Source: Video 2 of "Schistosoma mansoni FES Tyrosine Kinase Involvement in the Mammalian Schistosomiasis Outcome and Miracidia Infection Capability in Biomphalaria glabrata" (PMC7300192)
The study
The authors use RNA interference (soaking in double-stranded RNA, dsRNA) to lower the tyrosine kinase SmFES in several life stages of the parasitic flatworm Schistosoma mansoni, and test what the kinase does in the parasite and in infection of its mouse and snail hosts.

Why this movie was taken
It belongs to a set of three on the swimming of miracidia, the free-swimming larvae that hatch from eggs and infect the snail Biomphalaria glabrata. This one should be the unspecific control: eggs were soaked for seven days in dsRNA against GFP, then hatched under light. The other two show untreated and SmFES-dsRNA groups. Miracidia are in 1 mL of chlorine-free water in a 6-well plate, filmed through a stereomicroscope (10×, 30 frames per second). The protocol is 1 min of recording, addition of 70 µL of snail mucus, then 1 min more. No fluorescent marker is described. Single panel; no clock or scale bar in the frames seen, and the file's playback timing is uncertain.

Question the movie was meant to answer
How do control miracidia swim before and after snail mucus is added, and does their path or speed differ between the two periods?

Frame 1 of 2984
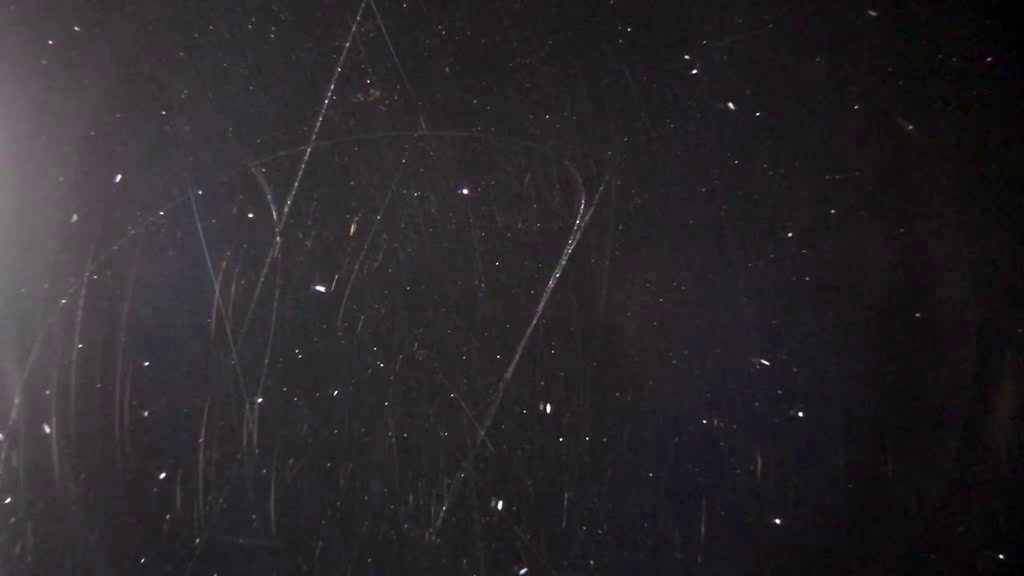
Schistosoma miracidia are free-swimming larvae with a single task: finding and penetrating a snail before their glycogen runs out, since they do not feed. From other work, each is about 150 µm long, driven by beating cilia on its epidermal plates, and carries an apical papilla, sensory endings, a small neural mass, penetration glands and germinal cells for the next stage. They typically swim in long, fairly straight runs, guided by light and gravity, and near chemicals released by snails they turn more often and circle, which keeps them close to the host. These larvae should be controls: GFP dsRNA has no matching schistosome transcript, so their swimming should reflect the soaking and RNAi handling without loss of SmFES. Adding mucus will test whether they still detect host cues and change path or speed.

The population now appears dispersed through the water, with no gathering that would suggest a local attractant, as expected before mucus. The small, bright, elongated bodies scattering light are probably miracidia, pointing in various directions; many of the finer points may be debris or egg remains, and the long lines look like scratches in the plastic, not swimming tracks. A single frame cannot show which bodies are swimming, or how fast.

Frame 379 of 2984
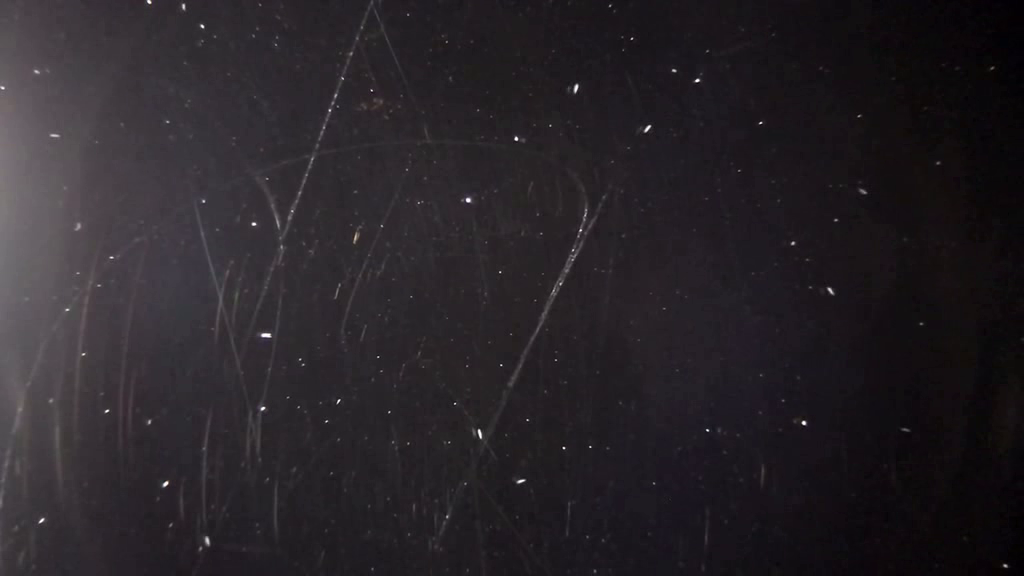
Part of this population is swimming actively and persistently, with no shared destination. Elongated larvae cross the field in long, nearly straight runs on differing headings, covering a little over two body lengths in every five frames and veering only a few degrees over that distance. Cilia on the epidermal plates probably drive this, fuelled by stored glycogen; in other work freshly hatched miracidia swim at about 2.2 mm per second (PMC3040701). Such even, straight travel is a search pattern that covers new water quickly when no host cue is present. The faint ghost beside many bodies lies to one side whatever their heading, so it is a reflection and says nothing about speed.

My first note was too generous: several bright bodies hold their place throughout and are debris, egg remains or resting larvae. One very bright body creeps steadily without changing orientation, which fits passive drift better than ciliary swimming.

Larvae keep entering and leaving without gathering, consistent with searching before mucus. The GFP-dsRNA soaking has therefore not abolished motility.

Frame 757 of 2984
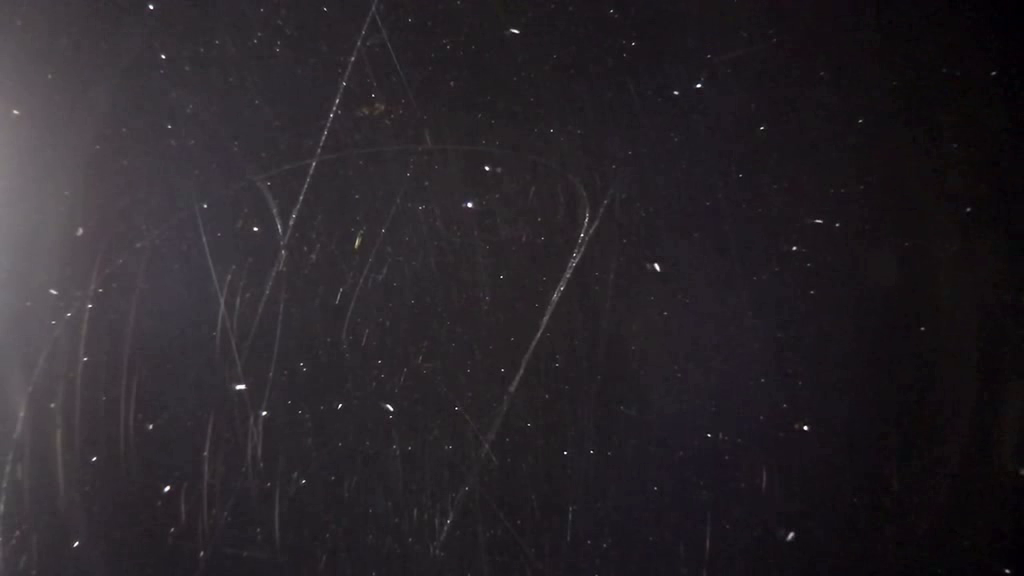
The larvae are still searching independently, and they show no response that would point to a host cue. Elongated bodies run almost straight across the water on differing headings, at the same even pace as before, each leaving view or crossing others without deflecting. Their long axes rock a few degrees about the line of travel while the paths stay smooth, as expected of a miracidium spinning as it swims behind its apical papilla. No cluster builds up and no animal doubles back repeatedly, so the larvae are probably still in the period before mucus.

The drift interpretation is now stronger. The bright creeping body and several small points nearby move in nearly the same direction, almost pausing and then advancing together, while other points stay fixed. Independent ciliary swimmers would not match like this, so a weak current, perhaps near the surface, is probably carrying passive material. Larvae may be carried by it too, but it is some thirty times slower than their swimming, so it hardly affects their paths.

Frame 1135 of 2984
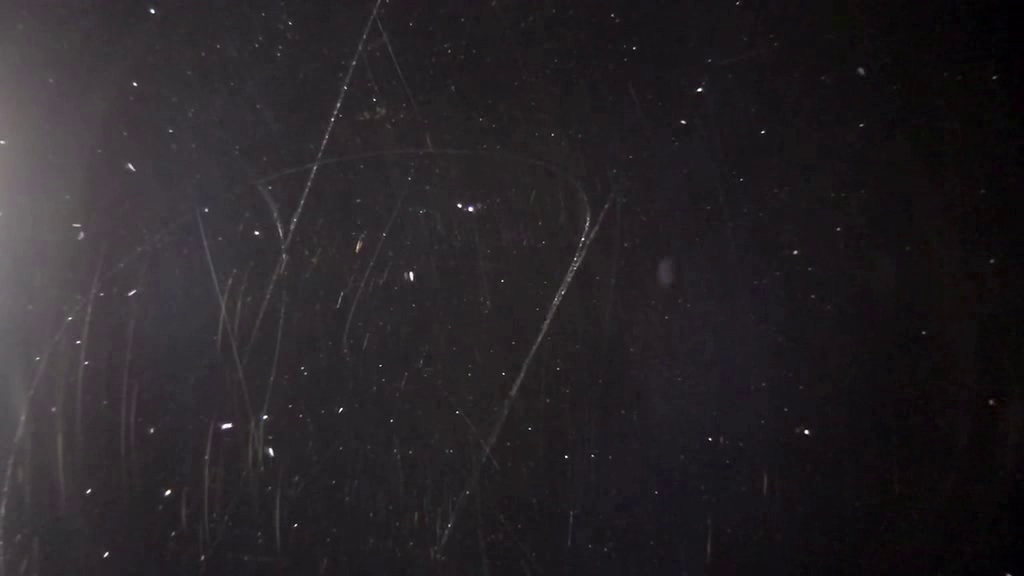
The miracidia are still swimming as dispersed, independent searchers. Elongated larvae with different headings cross the middle of the well in nearly straight runs and leave it again; several are there together early in the interval and fewer later, but these numbers are too small and brief to show a change in activity. Pace and straightness are unchanged from the earlier intervals, so the animals are not tiring or altering their search, and this gives a stable baseline. None collect at one place, so there is still no sign of a response to host cues.

The creeping bright body now changes course, and a small point well away from it makes the same turn at about the same time. Such matched turns again favour passive carriage, but the earlier steady creep was only one phase of a current that changes direction. Stirring by the larvae, convection or movement of the dish could cause it.

A soft, blurred shape in the latest frame could be an out-of-focus larva; it is not evidence that mucus has been added.

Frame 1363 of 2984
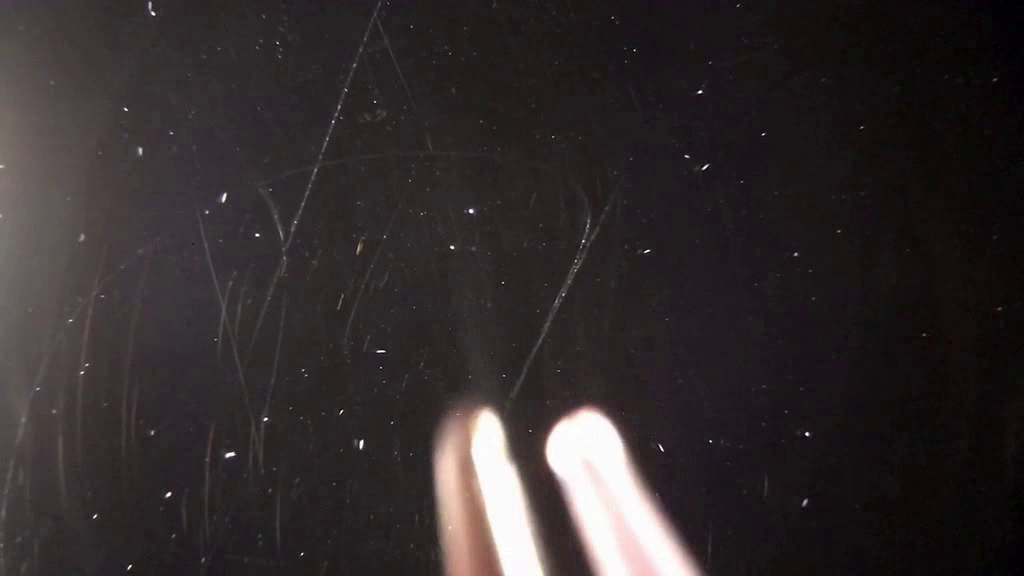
The miracidia are still swimming independently, and the mucus challenge is probably about to begin. A large, blurred, paired shape pushes into the field over about the last 20 frames; it is most likely a pipette tip and its reflection. No release of fluid is visible, so this cannot yet be called exposure to snail cues.

Just before it arrives, several elongated larvae share the open water in the middle of the well, pointing different ways and keeping their straight runs. With the tip in place, larvae remain nearby and elsewhere, without gathering or an obvious escape. This looks like the varying traffic of earlier samples, so it is no sign of attraction. Larvae could later react to the stirring or shading the tip causes as well as to mucus chemistry.

The bright creeping body and a small point near mid-field drift the same way, while a bright spot beside that point stays fixed, again favouring passive carriage. This current predates the tip, so the pipette did not start it.

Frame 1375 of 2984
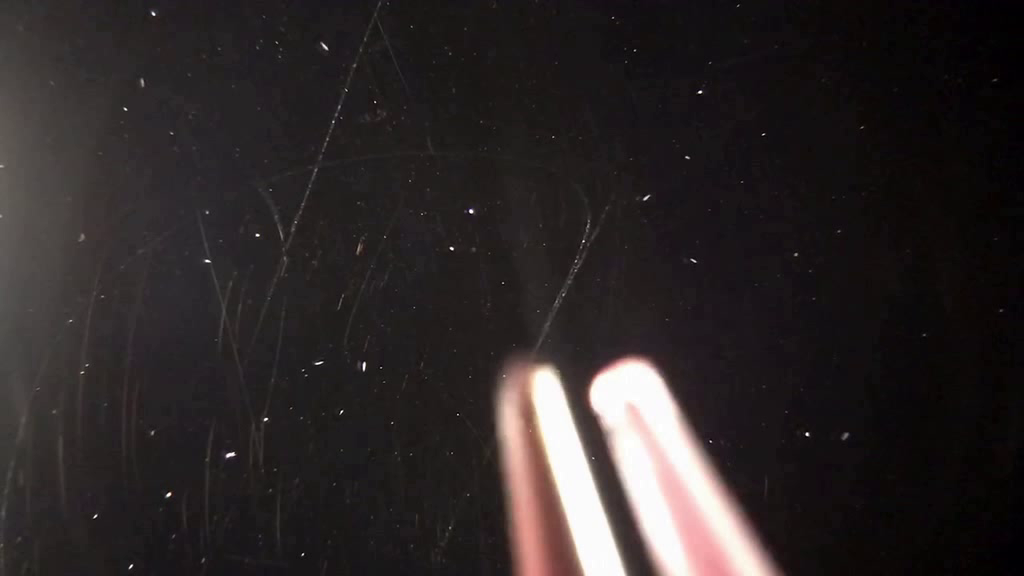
The miracidia swim forward on individual courses while the pipette tip moves over them. Larvae beside the tip run in differing directions, one nearly straight, while another bends its path and swings its long body round to match. This fits ciliary thrust with the apical papilla leading; a shared current would not produce such divergent, body-aligned paths. Gentle turns occur with no visible gathering, so turning alone cannot be taken as a mucus response.

No mucus release can be seen, although clear fluid could escape notice. The larvae show no common turn toward or away from the tip, so neither chemical attraction nor a shared escape from stirring is evident.

Each larva advances by nearly the same amount over every equal run of frames, a little over two body lengths in five frames for the faster ones, so these animals hold a steady ciliary pace and the shading and movement of the tip do not visibly slow them.

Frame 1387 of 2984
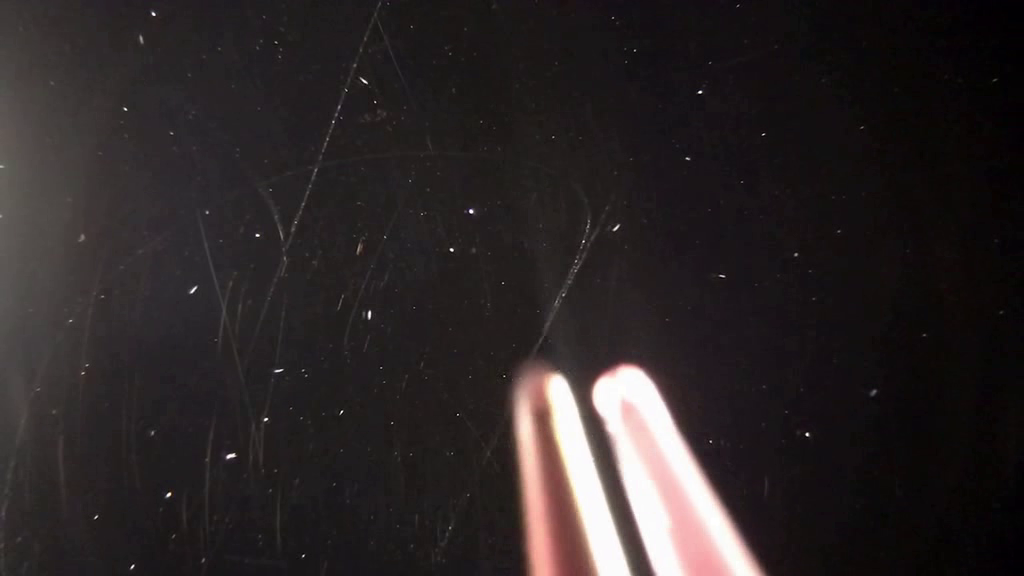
The miracidia keep swimming on their own courses around the pipette tip, and one turns sharply. Well away from the tip, a larva hardly advances while its body swings from crosswise to upright, then runs off obliquely along its new axis at about its earlier step. It may turn by bending its body or by uneven ciliary beating; neither can be resolved.

Close to the tip, paths diverge. One larva swims toward it on a gently bending path, while two to its right move away, one curving slightly. Farther off, two hold nearly straight courses away from the tip and another comes down the field. Bodies lying along these different paths point to ciliary propulsion, not flow from the pipette. Turning occurs well away from the tip as well as near it, so it cannot yet be attributed to mucus, whose release remains unseen.

Nothing gathers at the tip. Apart from the turning animal, the larvae advance in even steps, so the brief stall is part of that one animal's turn and not a shared pause.

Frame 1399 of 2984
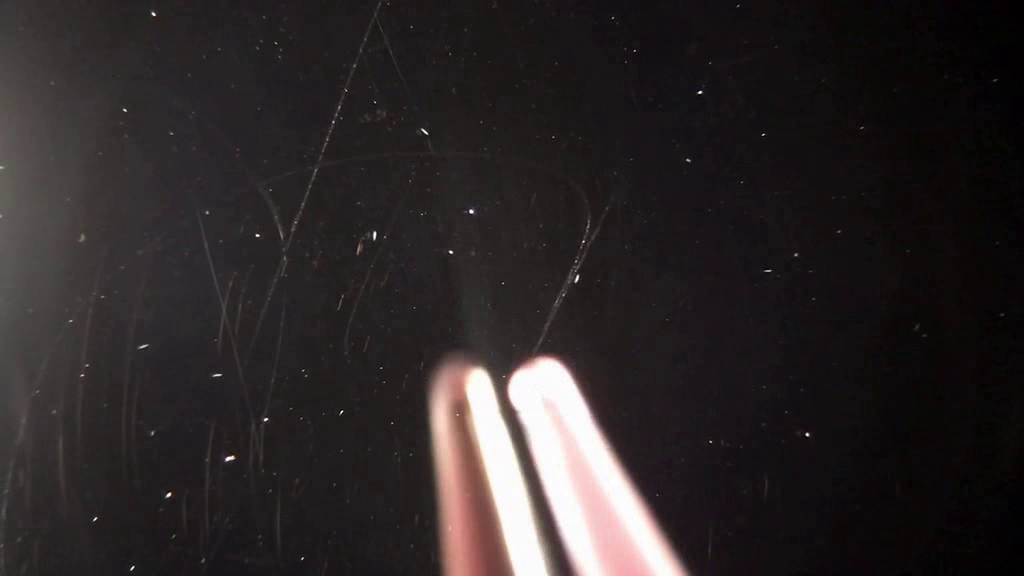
The miracidia hold their courses while the pipette tip sweeps sideways above them, so the moving tip neither draws nor repels them visibly. One larva runs straight past a resting bright body, another continues obliquely down the field, and a third moves steadily away to the right of the tip. Others cross their paths on different headings, which again points to each animal's own ciliary thrust rather than shared flow.

The larva nearest the tip keeps advancing toward where the tip had been and bends only slightly, without swinging round to follow it. Its body axis rocks between oblique and steep while its path stays fairly smooth. This probably reflects a helical course, since in other work miracidia spin about their long axis as they swim.

Mucus release remains unseen; the faint haze beyond the tip shifts with it, so it is more likely glare than a plume. Step lengths stay broadly similar, with no clear slowing or circling that would suggest host detection.

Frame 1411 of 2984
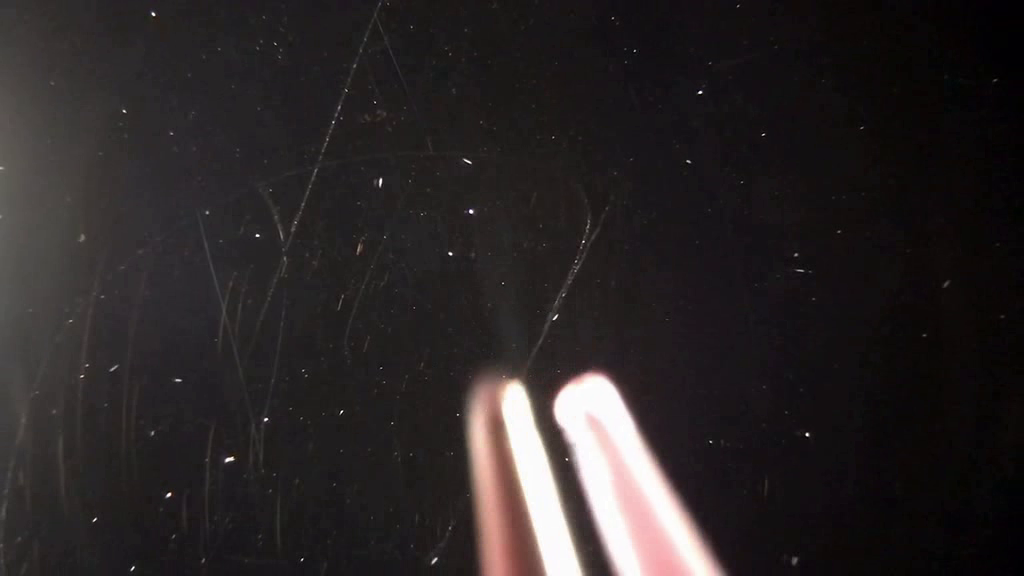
The miracidia are still steering independently around the moving pipette tip, with no common attraction or escape. The larva nearest the tip keeps running toward the tip's former position, body aligned with its path. Its course bends only slightly as the tip moves off sideways, too little to count as pursuit.

Elsewhere, one larva runs nearly straight up the field, another obliquely down across it, and two travel leftward while two on the far side head right or up and right. Two more enter from the lower edge. Such divergent courses, most with the body lying along the direction of travel, again favour ciliary propulsion over flow driven by the tip.

Steps differ between animals but are steady within each one, so the larvae probably have real differences in speed or swim at different angles to the image plane. The larva closest to the tip neither stalls nor circles, so host detection is not evident. Mucus release remains unseen, and the faint haze still follows the tip, favouring glare.

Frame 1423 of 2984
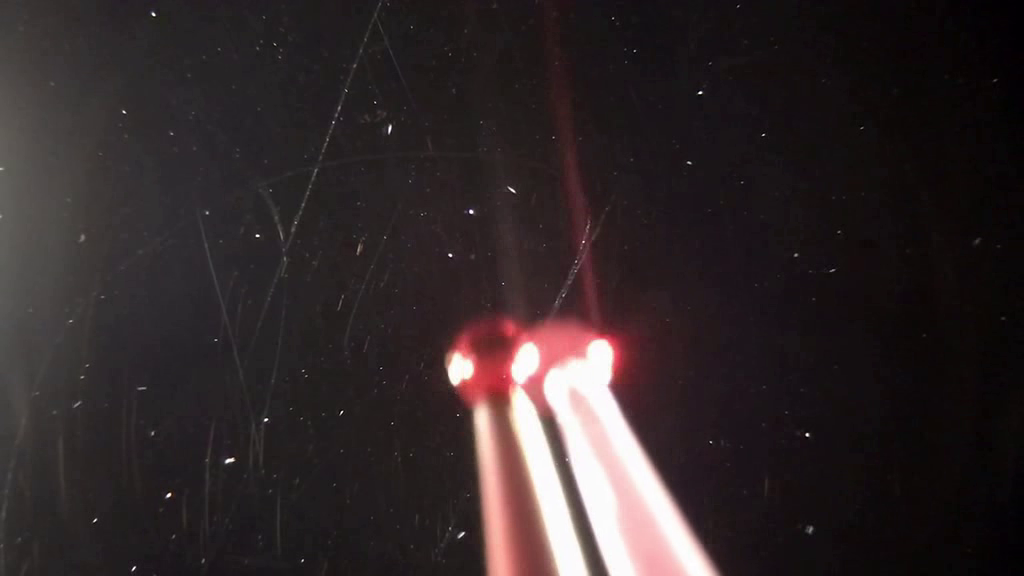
The miracidia keep their separate courses as the mucus is presented: a rounded, strongly tinted drop now hangs at the pipette tip, with its reflection beside it. This is most likely the snail mucus. *Biomphalaria* blood carries dissolved haemoglobin, so the tint could come from some haemolymph in the preparation, though a dye is possible.

The streak beyond the drop appears along its full length together with the drop, and runs parallel to the old haze, so it is more likely light cast through the drop than a plume. The cue has therefore not demonstrably entered the water.

The larva nearest the tip swims on until the tip and drop hide it; the tip also moved toward it, so this is not evidence of attraction. To its left, one larva runs almost straight up the field and another obliquely downward, both at their usual step; others head off to the right. None of them pauses or turns as the drop appears, so its sight, shade or vibration brings no common reaction.

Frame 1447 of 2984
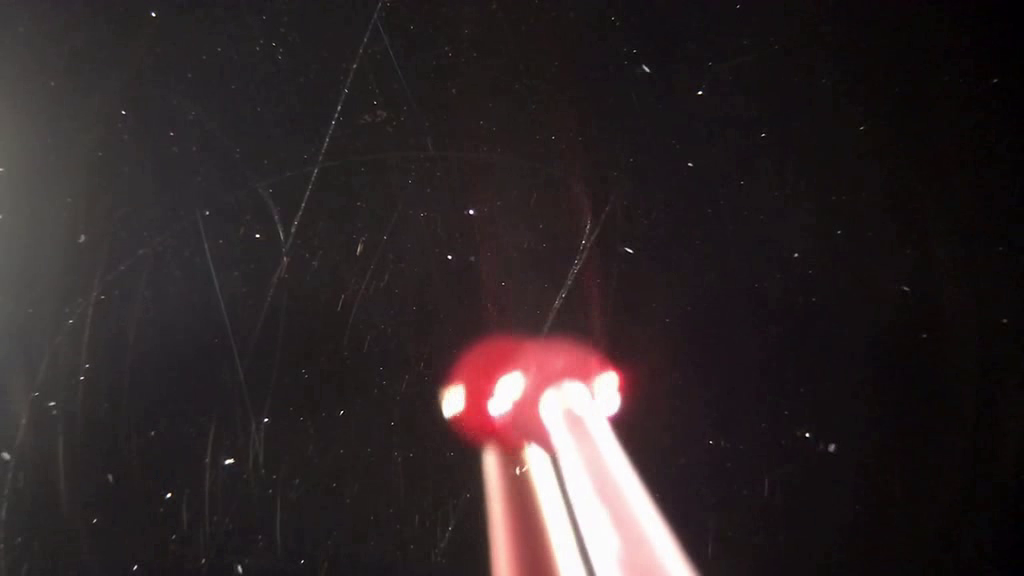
The miracidia keep searching on separate courses while the mucus drop swells at the pipette tip. The drop fills out early, then hardly changes and keeps a smooth edge, so the cue is probably still held by surface tension and may hang clear of the water. The tinted streak fades as the drop enlarges, which supports reading it as light cast through the drop.

One larva runs obliquely past the front of the drop in an almost straight line, with even steps and its body aligned, and neither turns in nor slows. Another leaves straight up the field, and one enters from above on a diagonal. These animals behave just as they did before the drop appeared. That is no test of chemical attraction, since nothing shows that the mucus has reached their water.

A larva from below swims steadily toward the drop, its image overlapping the pipette. A second small body appears by the drop's base and the two come close; it may be the larva hidden earlier, or a reflection. The approach began as the larva's existing course, so it need not be host-seeking.

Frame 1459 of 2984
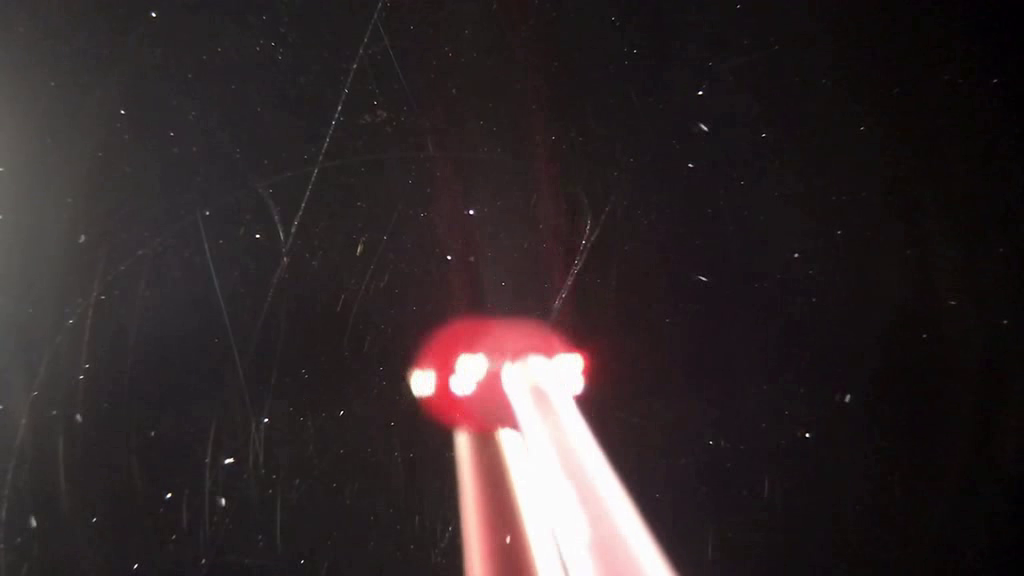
The miracidia go on searching without any change that the mucus drop could explain, and the drop stays on the tip. It keeps its size and smooth edge while the pipette carries it sideways, so its contents have still not visibly reached the water.

The larva that crossed in front of the drop keeps going away from it on an almost straight line with even steps. Its body axis tilts back and forth while the path stays smooth, again fitting a helical course. The diagonal swimmer above runs parallel to it for now, but another to the right of the drop climbs up the field and two at the left run in opposite directions, so a shared current cannot explain these paths.

Beneath the drop, where two small bodies met, one now swims steadily down and away. It may be the larva hidden earlier, or the approaching one turned back. Since the drop probably hangs clear of the water, neither its departure nor the lack of settling says whether these larvae sense mucus.

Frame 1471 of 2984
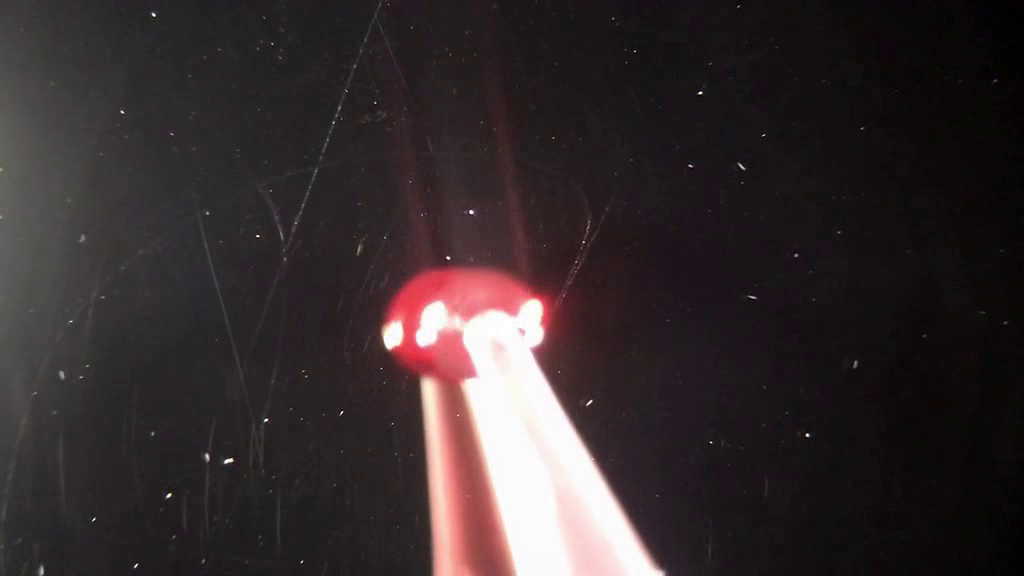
The miracidia still steer independently, and the mucus drop holds none of them. The drop is carried obliquely across the well with a smooth edge and no obvious loss of volume, and the tinted streaks shift with it, so the host cue is probably still held at the tip.

A larva emerges beside the pipette, partly uncovered as the tip moves off, and advances up and away with its body along its path. It may have been one of those hidden near the drop, but its identity is lost, so this is neither attraction nor avoidance.

The larva that crossed the drop keeps an almost straight, shallow course with even steps, while the diagonal swimmer above now descends more steeply, so they no longer run parallel. Another climbs on the right, and larvae at the left go both up and down; such divergence again favours ciliary propulsion over flow. No circling or slowing that would suggest host detection is visible.

